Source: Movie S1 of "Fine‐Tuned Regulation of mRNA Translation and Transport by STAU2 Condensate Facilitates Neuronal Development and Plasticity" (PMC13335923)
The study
STAU2 is a double-stranded RNA-binding protein that packages messenger RNAs into granules in neurons. The authors study the physical properties of STAU2 assemblies, using purified protein, cell lines and rat hippocampal neurons, and ask how these relate to RNA transport and translation.

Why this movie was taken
It belongs to the basic test-tube description of the protein. There are no cells. Full-length recombinant human STAU2, made in E. coli, is imaged in a home-made glass flow chamber by differential interference contrast (DIC), so there is no fluorescent colour. The round bodies are what the paper calls STAU2 droplets. The general assay buffer is 50 mM Tris-HCl pH 8.0, 100 mM NaCl, 2 mM DTT, without crowding agent; the protein concentration for this movie is not stated. Single panel. The printed clock runs from 00:00 to 07:20, most likely min:s, which over 89 frames means about 5 s per frame. The length of the white scale bar is not given.

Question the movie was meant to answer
How do the STAU2 droplets behave over time, in shape, size, number and contact with one another?

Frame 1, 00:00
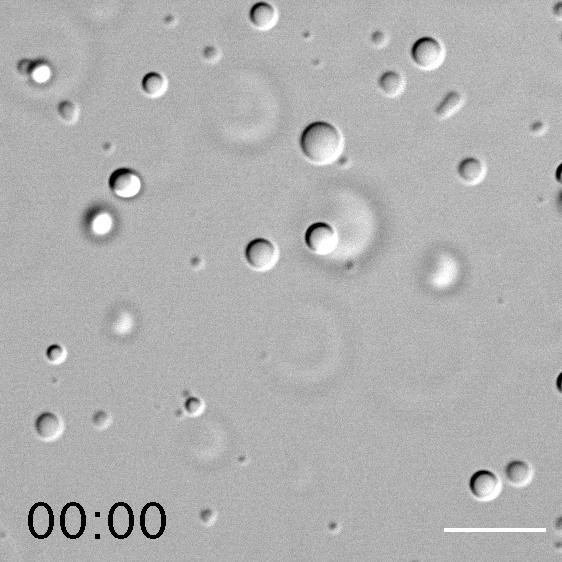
Purified full-length STAU2 has separated from buffer into a protein-rich phase, seen as round droplets amid a dilute solution of the same protein. In neurons, STAU2 binds double-stranded regions of mRNAs and packages them into granules. Here there are no cells, partner proteins or added RNA that we are told of, so the protein probably condenses through its own weak, multivalent contacts, though RNA carried over from E. coli can't be excluded. DIC shows refractive-index gradients, so the crisp edges mark dense protein meeting dilute solution.

Condensation is already well under way: droplets range from tiny specks to one several times wider, and most in-focus outlines are circular, as expected when surface tension minimises area. Broad, blurred bodies lie at other depths, probably still suspended and able to settle on the glass. One rod-shaped body breaks the pattern; it could be a pair caught mid-fusion, a slowly relaxing or arrested assembly, or material pinned to the glass. Several droplets sit close together, including a pair with a narrow gap.

The test is what follows contact. Liquid droplets should merge and round up, at a speed set by viscosity relative to surface tension; gel-like ones should stick without rounding. One frame cannot decide.

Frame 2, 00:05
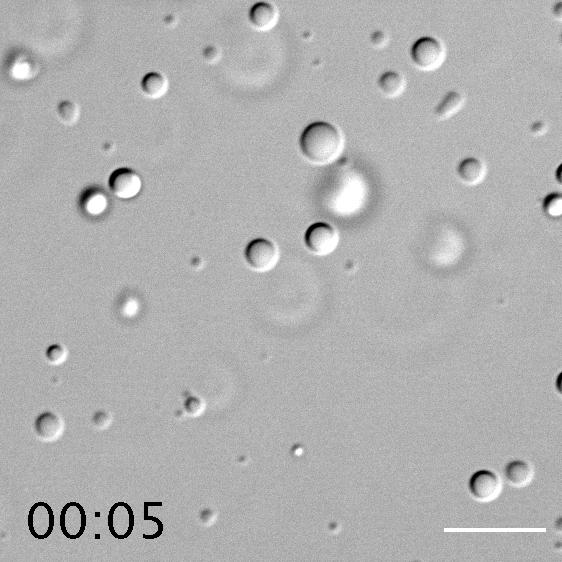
The STAU2 droplets sort into two populations: most sharply focused ones hold their positions, probably settled on and stuck to the glass, while the blurred ones are still suspended and moving. Most suspended bodies shift in roughly the same direction within 5 s, which suggests residual flow in the chamber more than random Brownian motion. They also change depth. The large body near the middle becomes more compact and contrasted, probably as it nears the focal plane, while its neighbour becomes fainter, so neither change need mean growth or dissolution.

Flow and settling could bring droplets together. One mobile droplet has moved close to an adherent one, but it lies slightly out of focus, so their apparent closeness doesn't establish contact. I see no clear fusion. The narrowly separated pair keeps its gap, and the rod keeps its length and orientation. That makes rapid fusion less likely for the rod and favours slow relaxation, arrest or surface pinning.

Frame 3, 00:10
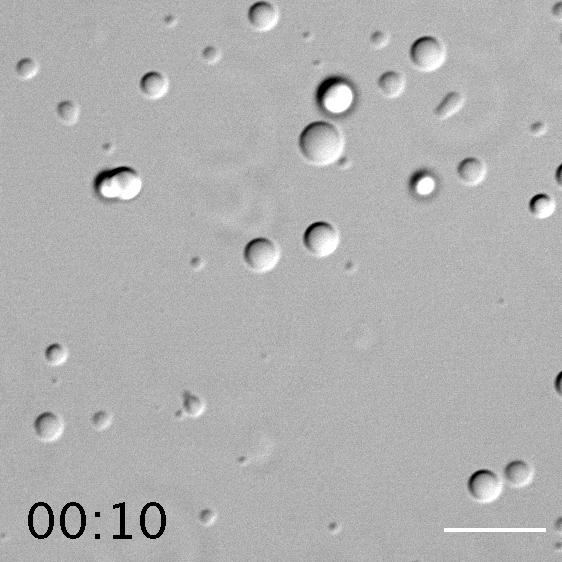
Residual flow and settling bring STAU2 droplets together at the glass, close enough to test fusion. At the upper left, a small adherent droplet that a blurred suspended body had been covering is now in clear view, a sharp disc in its old place. The suspended body probably passed over it, although absorption can't be excluded. Several adherent droplets also look slightly wider and shallower in contrast, so the protein-rich phase may be wetting the glass and spreading, as a liquid can; a focus change could contribute.

Two suspended bodies near the middle now look compact and dark-rimmed, probably the blurred neighbours from 5 s ago carried along by flow and closer to focus, though identities are uncertain across such large jumps. Most broad, faint bodies have left the focal range, the field or both.

The most informative pair is at the left, where a mobile droplet now overlaps an adherent one. The notch between them remains, so this is early contact or one lying over the other, not yet proven fusion. The narrow-gap pair and the rod persist.

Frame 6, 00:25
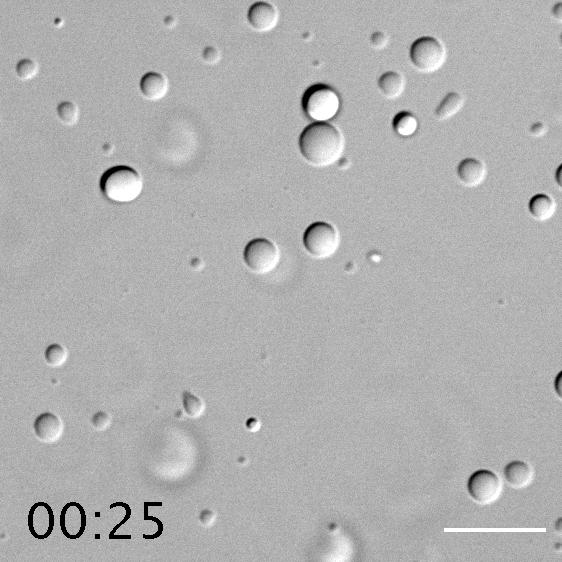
STAU2 droplets can flow and fuse: the overlapping pair at the left, ambiguous at 00:10, was true contact. Its notch fills within 5 to 10 s, and by 00:25 the two have become one smooth, slightly oval body. Surface tension is probably pulling protein across the neck to shrink the interface, and relaxation over some 15 s suggests a viscous liquid rather than a rigid gel.

Touching doesn't guarantee merging, however. The mobile droplet near the middle reaches the large adherent one by 00:15, then stays beside it with both outlines intact. A thin buffer film may still separate them, or they may meet at different heights.

At the lower left, a small adherent droplet with a side bump has smoothed only to a teardrop. Smaller liquid bodies should round faster, so glass pinning probably holds its shape. The adherent rod isn't inert either: it has widened by roughly a fifth while keeping its length, as a liquid strip wetting the glass between pinned ends would. Other suspended droplets keep drifting and coming into focus, consistent with continued settling.

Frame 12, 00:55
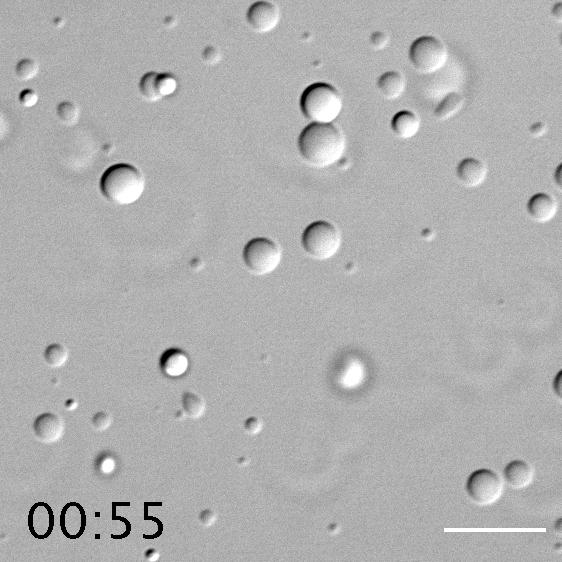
STAU2 droplets keep settling, spreading and fusing, and the fusion product at the left has relaxed from an oval toward a circle, though at 00:55 it is still roughly a tenth longer than wide. Its rounding has slowed after a fast start, probably because it is also spreading on the glass. A second merger supports liquid behaviour: a small mobile droplet reaches the left member of the central pair by 00:30, is a shrinking bump by 00:40, and is fully absorbed by 00:50. At the upper left, another arrival overlaps an adherent droplet by 00:55, but the notch remains.

Freshly landed droplets widen and lose contrast while older adherent neighbours change little, which makes wetting of the glass more likely than a focus change.

Contact in projection still doesn't ensure fusion. One suspended droplet passes the teardrop without merging, probably at another height. The touching large pair stays separate for some 40 s, its contact face flattening from about 00:35, as if a thin buffer film or interfacial barrier were draining slowly. The teardrop's tip has blunted, suggesting slow relaxation against pinning rather than complete arrest, while the rod persists.

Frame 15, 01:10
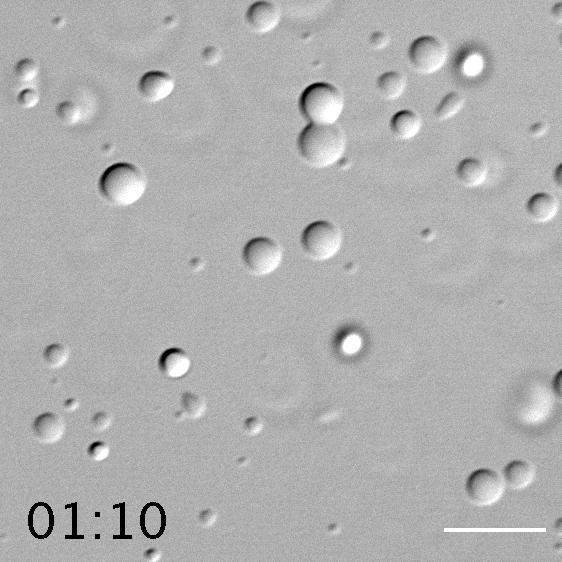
The large touching STAU2 pair starts to fuse in this interval, some 40 to 50 s after contact. The dark boundary between its droplets fades steadily from 00:55, and by 01:10 less than a fifth of its initial contrast is left, although the outline keeps a pinched waist. Joining the interfaces was probably the slow step, perhaps drainage of a buffer film, since protein bridges the gap soon after the boundary gives way.

Another fusion confirms the liquid behaviour: the new arrival overlapping the adherent droplet at the upper left keeps its notch until 01:00, begins merging by 01:05, and forms one smooth oval by 01:10. Rounding is unfinished.

A faint, elongated body suspended at the lower centre changes orientation from frame to frame without rounding. If it is STAU2 rather than a contaminant, glass pinning can't be the only source of non-round shapes, and the adherent rod may have landed already elongated.

Suspended droplets no longer share one direction of travel, so residual flow has probably weakened, leaving mainly Brownian motion and settling. One small droplet comes into focus and stops at the lower left, while earlier arrivals widen and lose contrast as they wet the glass.

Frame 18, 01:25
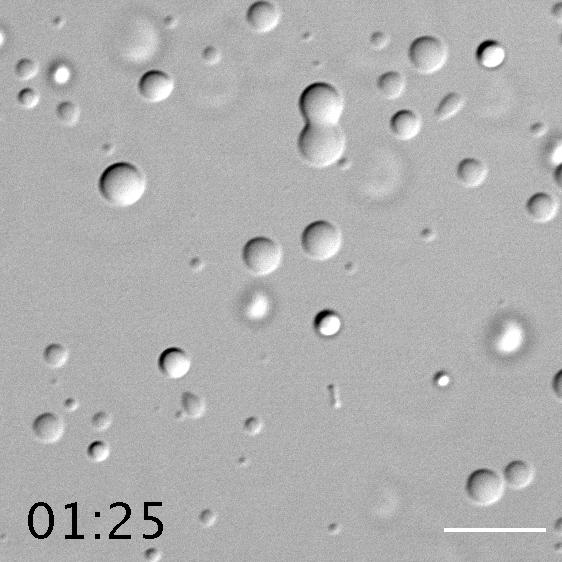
The large STAU2 pair turns its opened boundary into a real neck. The last trace of the boundary on its axis disappears by 01:15 to 01:25 and the notch becomes a smooth, widening waist, though the two lobes remain distinct. Protein inside both droplets has therefore stayed able to flow after the long wait in contact. The earlier fusion at the upper left supports this: its oval has become almost circular.

Settling continues: the droplet at the upper right comes into focus and stops by 01:15 to 01:20, and the central one sharpens while still drifting.

The suspended elongated body sharpens into a thin rod with knob-like ends and stays extended for at least 10 s. It may be tiny droplets stuck together without merging, an arrested assembly or a contaminant. The adherent rod, teardrop and narrow-gap pair hardly change over these 15 s, so relaxation isn't uniform.

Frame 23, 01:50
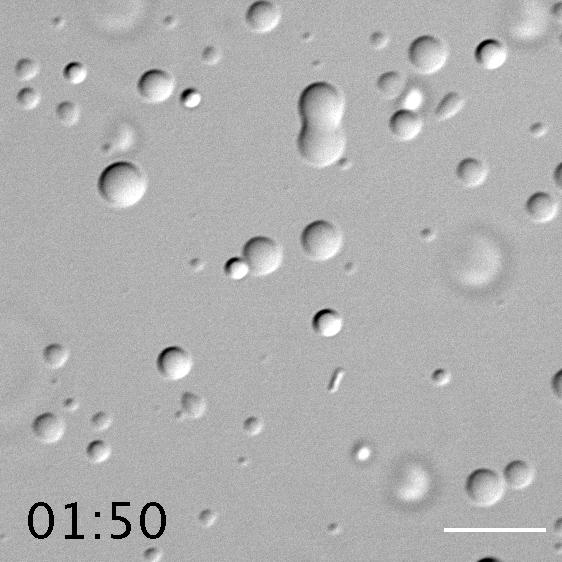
The large STAU2 pair keeps fusing, but slowly: by 01:50 its waist is shallow, while the far ends of both lobes have hardly moved in. The protein-rich phase is still flowing into the neck, so the assembly isn't arrested. Rounding is slower than in the earlier mergers, partly because bigger droplets relax more slowly and probably also because both lobes are stuck to the glass at their edges.

A suspended droplet drifts up to the left member of the central pair and comes to rest against it by 01:40. Both outlines stay intact through 01:50, another delay between apparent contact and merging.

Droplets that have recently landed, including the central one, widen and soften in contrast as they wet the glass. Depth motion isn't only downward, since a body at the right blurs outward, probably leaving the focal plane rather than dissolving.

The thin rod turns repeatedly without shortening, yet barely travels. It may be hovering near the glass or loosely tethered, so "suspended" was too firm. The adherent rod, teardrop and narrow-gap pair persist.

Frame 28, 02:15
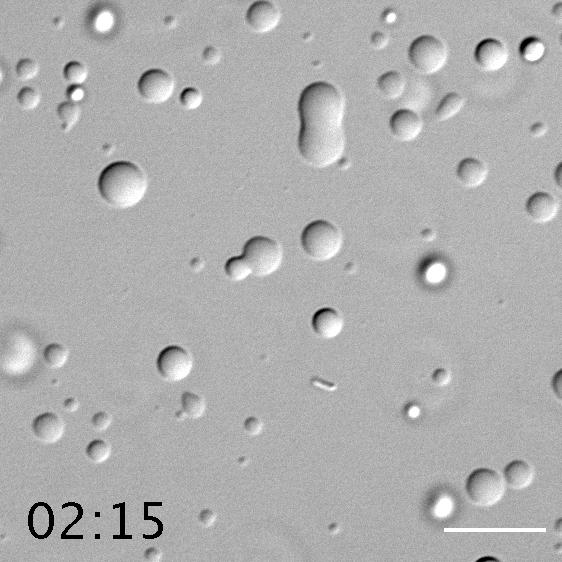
The STAU2 droplet that came to rest against the left member of the central pair is now fusing with it, after a delay of about 25 to 30 s. It first widens and loses contrast as it wets the glass, then the boundary between them opens by about 02:10 and a smooth neck joins them at 02:15. Spreading may have helped by pressing the two interfaces together and thinning the film between them.

The large fused pair relaxes ever more slowly. Its waist is shallower, but its far ends have barely moved, which strengthens the case that adhesion to the glass resists rounding.

Supply continues: suspended bodies sharpen as they approach the focal plane. At the upper left, a small droplet adds a persistent tail to an adherent one by 01:55, and a mobile droplet lodges between that droplet and its neighbour, not yet clearly fused. Another body crosses near the large droplet at the upper right without merging, probably at a different height. The thin rod turns until 02:00, then only rocks by several degrees in one spot, so it may be catching on the glass; the adherent rod, teardrop and narrow-gap pair persist.

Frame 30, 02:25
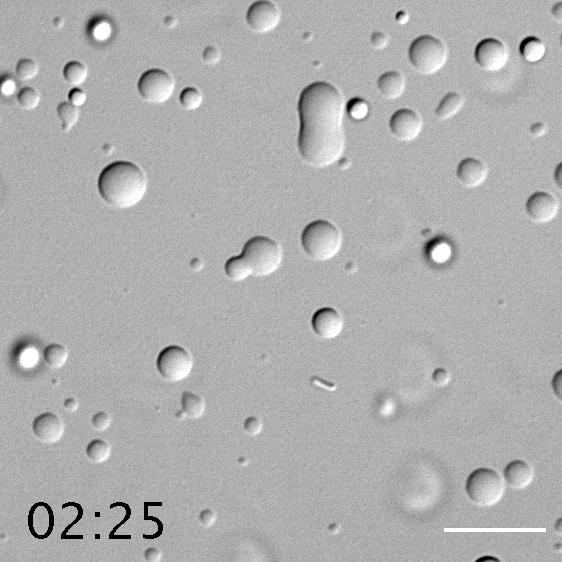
The newest STAU2 fusion is now in its slow phase: at the left of the central pair, the notch at the neck smooths over 10 s, yet both lobes remain distinct. The large fused body's waist flattens slightly more while its ends stay put. Protein is probably still flowing into both necks against adhesion to the glass.

At the upper left, the adherent droplet and its tail have blended into a smoother teardrop, so the tail was probably a small droplet merging slowly. The mobile droplet lodged above it sharpens but keeps its own outline.

Settling brings new candidates for fusion. A blurred body near the upper-right cluster comes into focus, apparently passes over a small adherent droplet without merging, and by 02:25 lies beside the large fused body, with contact unproven. Two bodies at the lower right blur instead, probably moving out of focus rather than dissolving. The thin rod barely turns this time, perhaps because it has caught on the glass.

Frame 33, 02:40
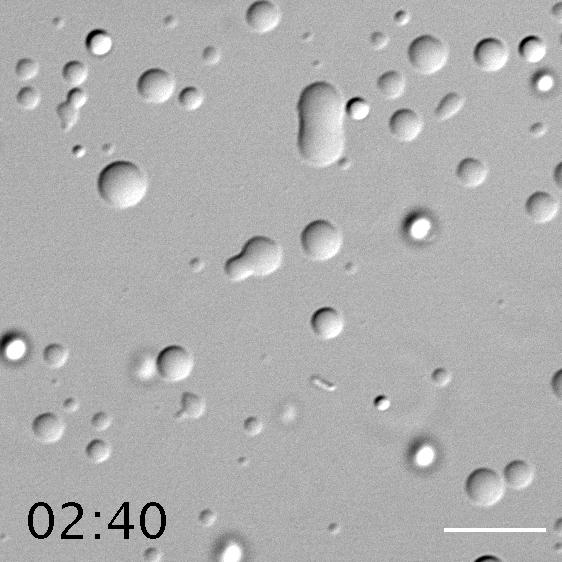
STAU2 droplets start another merger at the upper left. The lodged droplet lands, loses contrast as it wets the glass, and by 02:40 a smooth neck joins it to the teardrop below, while the droplet above stays separate. This again follows a delay after apparent contact, so wetting and fusion remain closely linked in time. Near the lower-left teardrop, a tiny neighbour is now linked by a thin bridge, probably another slow merger.

Older fusions creep on: the central pair's notch becomes shallower with both lobes still distinct, and the large fused body barely changes, as expected if glass adhesion resists rounding.

Settling continues. A small droplet near the thin rod goes from blurred to crisp within 15 s, and a large body at the lower right re-sharpens, supporting defocus rather than dissolution earlier. The droplet beside the large fused body keeps its outline. Another leaves its adherent neighbour at the left without merging. The thin rod keeps its place and angle, so it has probably stuck to the glass.

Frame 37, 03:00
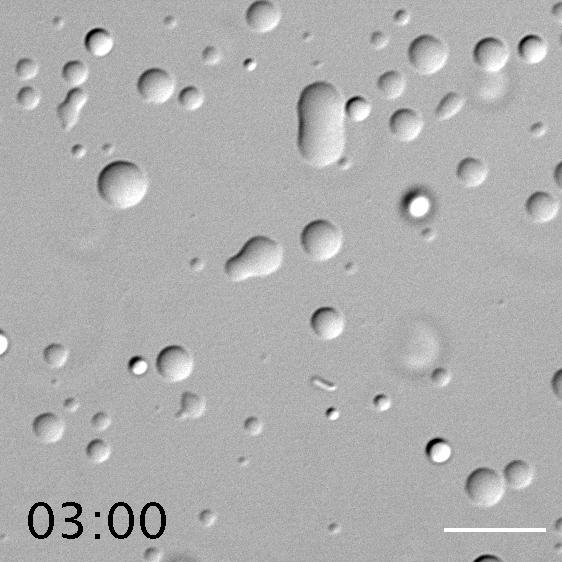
The STAU2 protein phase keeps flowing within joined droplets, while new ones land faster than they fuse. At the upper left, the neck opened by 02:40 fills in, and the landed droplet and teardrop now form one irregular, elongated body; the droplet above stays separate. The central pair's notch flattens until it is pear-shaped, but its far end stays put, again suggesting drag from the glass.

Several droplets land within 10 to 15 s. A small one left of the large fused body comes into focus by 02:55 and stops, and a larger one at the lower right stops by 02:50. The droplet beside the large fused body widens and loses contrast as it wets the glass, yet keeps its own outline.

Crossing paths again don't guarantee merging. One suspended droplet passes over a small adherent one, which reappears intact by 03:00, so they were probably at different heights. Another overlaps the thin rod at 02:45 and leaves it unmoved, supporting its attachment to the glass.

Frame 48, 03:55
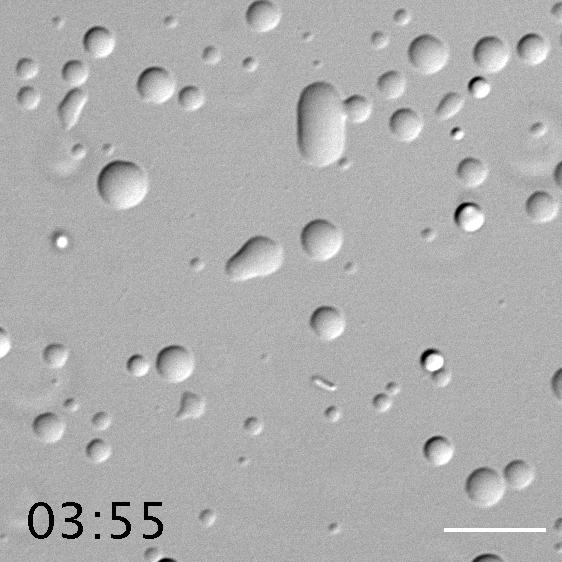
STAU2 starts another delayed merger: the droplet beside the large fused body joins it. It keeps spreading until it presses against its neighbour, the dark boundary between them fades steadily from about 03:30, and by 03:55 it is nearly gone and a neck has formed. The delay since they came side by side is roughly 75 to 90 s, and spreading again comes first, so wetting probably helps bring the edges together.

Other joined bodies smooth further without becoming round. At the upper left, the irregular merger becomes a smooth elongated body, the central pear's notch nearly vanishes, and the lower-left teardrop's bridge fills into a triangular flank. Their ends hardly retract: surface tension probably erases tight curvature quickly, while adhesion at the glass edge resists full rounding.

Fusion may also occur from above. Near the upper left, a small suspended droplet reaches a large adherent one by 03:25, shows as a spot inside its outline that fades in place, and is gone by 03:45. Absorption is likely.

Two larger droplets come into focus and stop at the right, by 03:30 and 03:40. Another overlaps a small adherent droplet from 03:45 with both outlines intact, so it may sit higher. Both rods and the narrow-gap pair persist.

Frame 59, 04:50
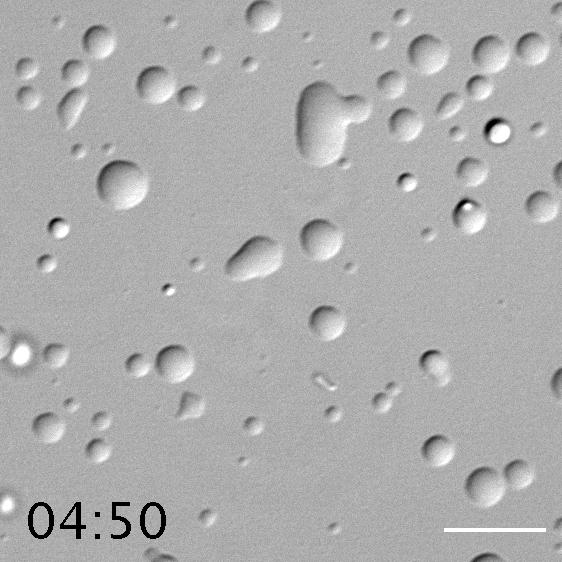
STAU2 droplets are still liquid enough to fuse almost five minutes in. The neck between the large fused body and its side neighbour loses its last internal boundary by about 04:10 and broadens smoothly through 04:50. At the lower right, the droplet overlapping a small adherent one loses contrast as it wets the glass; the boundary between them fades at about 04:20 to 04:30, and they form a snowman shape by 04:40 to 04:50. Spreading probably brings the two edges together at the glass, so wetting may often set when fusion starts.

Small arrivals behave differently from one another. A tiny bright spot at the edge of the large body shows only at 04:10, either a droplet absorbed within seconds or one passing over. A similar spot sits on a large droplet at the right throughout, flickering and shifting at its upper edge, still present at 04:50. It may be a small droplet hovering or perched there, though an enclosed pocket of buffer is possible.

Several small droplets come into focus and stop at the left and right. The central pear and adherent rod barely change, consistent with pinning.

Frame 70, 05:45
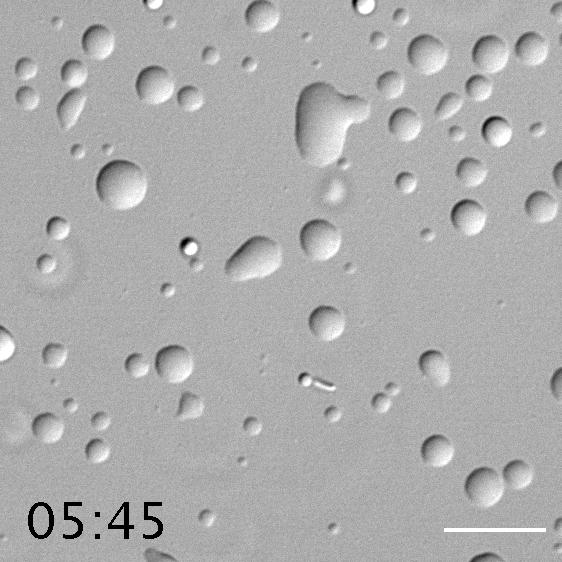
The STAU2 phase still fuses nearly six minutes in. The bright spot on the large droplet at the right vanishes by 05:00, leaving one smooth circle, so it was more likely a perched droplet being absorbed than a trapped buffer pocket, though it could have drifted off. At the lower right, the snowman is still waisted at 05:20 but a nearly smooth oval by 05:45. The side lobe on the large fused body blends into it through a wider, gently curved neck, while its outer end hardly retracts, again consistent with glass adhesion opposing surface tension.

Wetting continues too: the high-contrast droplet at the upper right and two smaller ones widen and lose contrast in place, without visible fusion.

New droplets still arrive. One sharpens beside the thin rod by 05:35 and stays at its end, but neither changes shape, so the rod shows no sign of merging. Another comes into focus above the small droplet near the central pear, with contact unproven. The triangular body persists.

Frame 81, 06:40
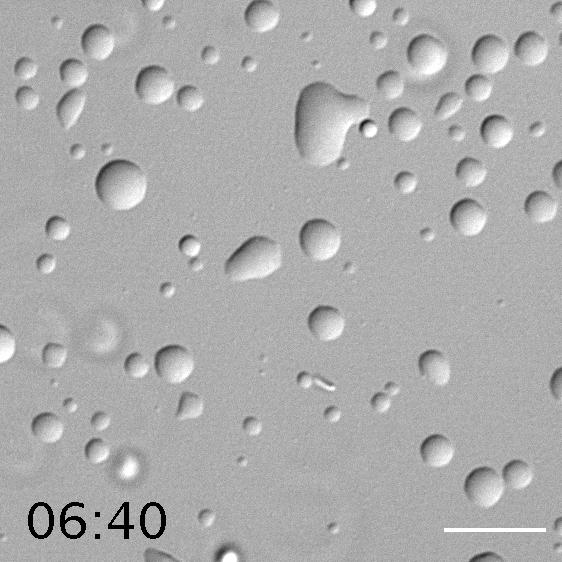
The STAU2 phase spends this interval mostly wetting the glass and smoothing joins it has already made, with one small fusion. At the upper left, a bright spot appears on the edge of a small adherent droplet at 05:50 and fades in place by 06:00. The droplet's outline on that side stays squarer and bulged through 06:40, so the spot was very probably a tiny droplet absorbed within about 10 s, its shape then held by the glass.

The side lobe on the large fused body widens at its base into a tapering flank while its tip stays out, so protein still flows into the neck but the glass edge probably resists retraction. The high-contrast droplets at the upper right and beside the central pear widen and soften in place. The latter now meets its small lower neighbour without a clear neck.

A mobile droplet wanders below the large body, then stops under the lobe by 06:20. It keeps a sharp outline through 06:40, another delay between apparent contact and fusion.

The droplet at the thin rod's end spreads while the rod stays straight, so the two materials still behave differently. Suspended droplets keep arriving, with one sharpening at the lower left, so supply by settling continues.

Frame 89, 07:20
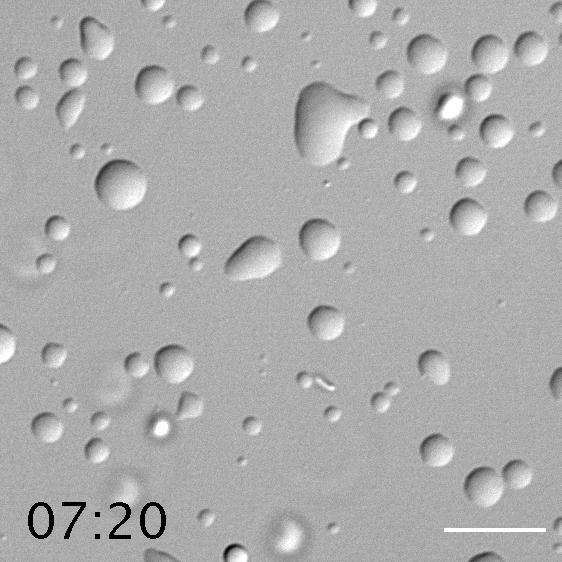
STAU2 droplets remain able to fuse at the end of the movie, more than seven minutes in. At the upper left, a suspended body crosses the round adherent droplet at 06:45, then sits as a distinct bump on its upper edge from 06:50 to 07:05. By 07:10 to 07:15 the two share one smooth outline, and at 07:20 they form a blunt teardrop. This contact joins within about 20 to 25 s, but the corner stays out, probably because rounding must work against adhesion to the glass.

The droplet under the large body's lobe widens and loses contrast as it wets the glass, still without a clear neck. Another lands at the bottom edge.

At the upper right, a mobile droplet crosses a large adherent one, which stays intact, and ends over the adherent rod, hiding it at 07:20, with contact unproven. Just before being covered, that rod had become a spindle about a third wider than at the start, with its ends still nearly in place, as expected for slow wetting between pinned ends. The older irregular bodies and the thin rod barely change. Over the whole movie, then, STAU2 behaves as a viscous, wetting liquid whose mergers often begin late and whose rounding is probably limited by the glass.

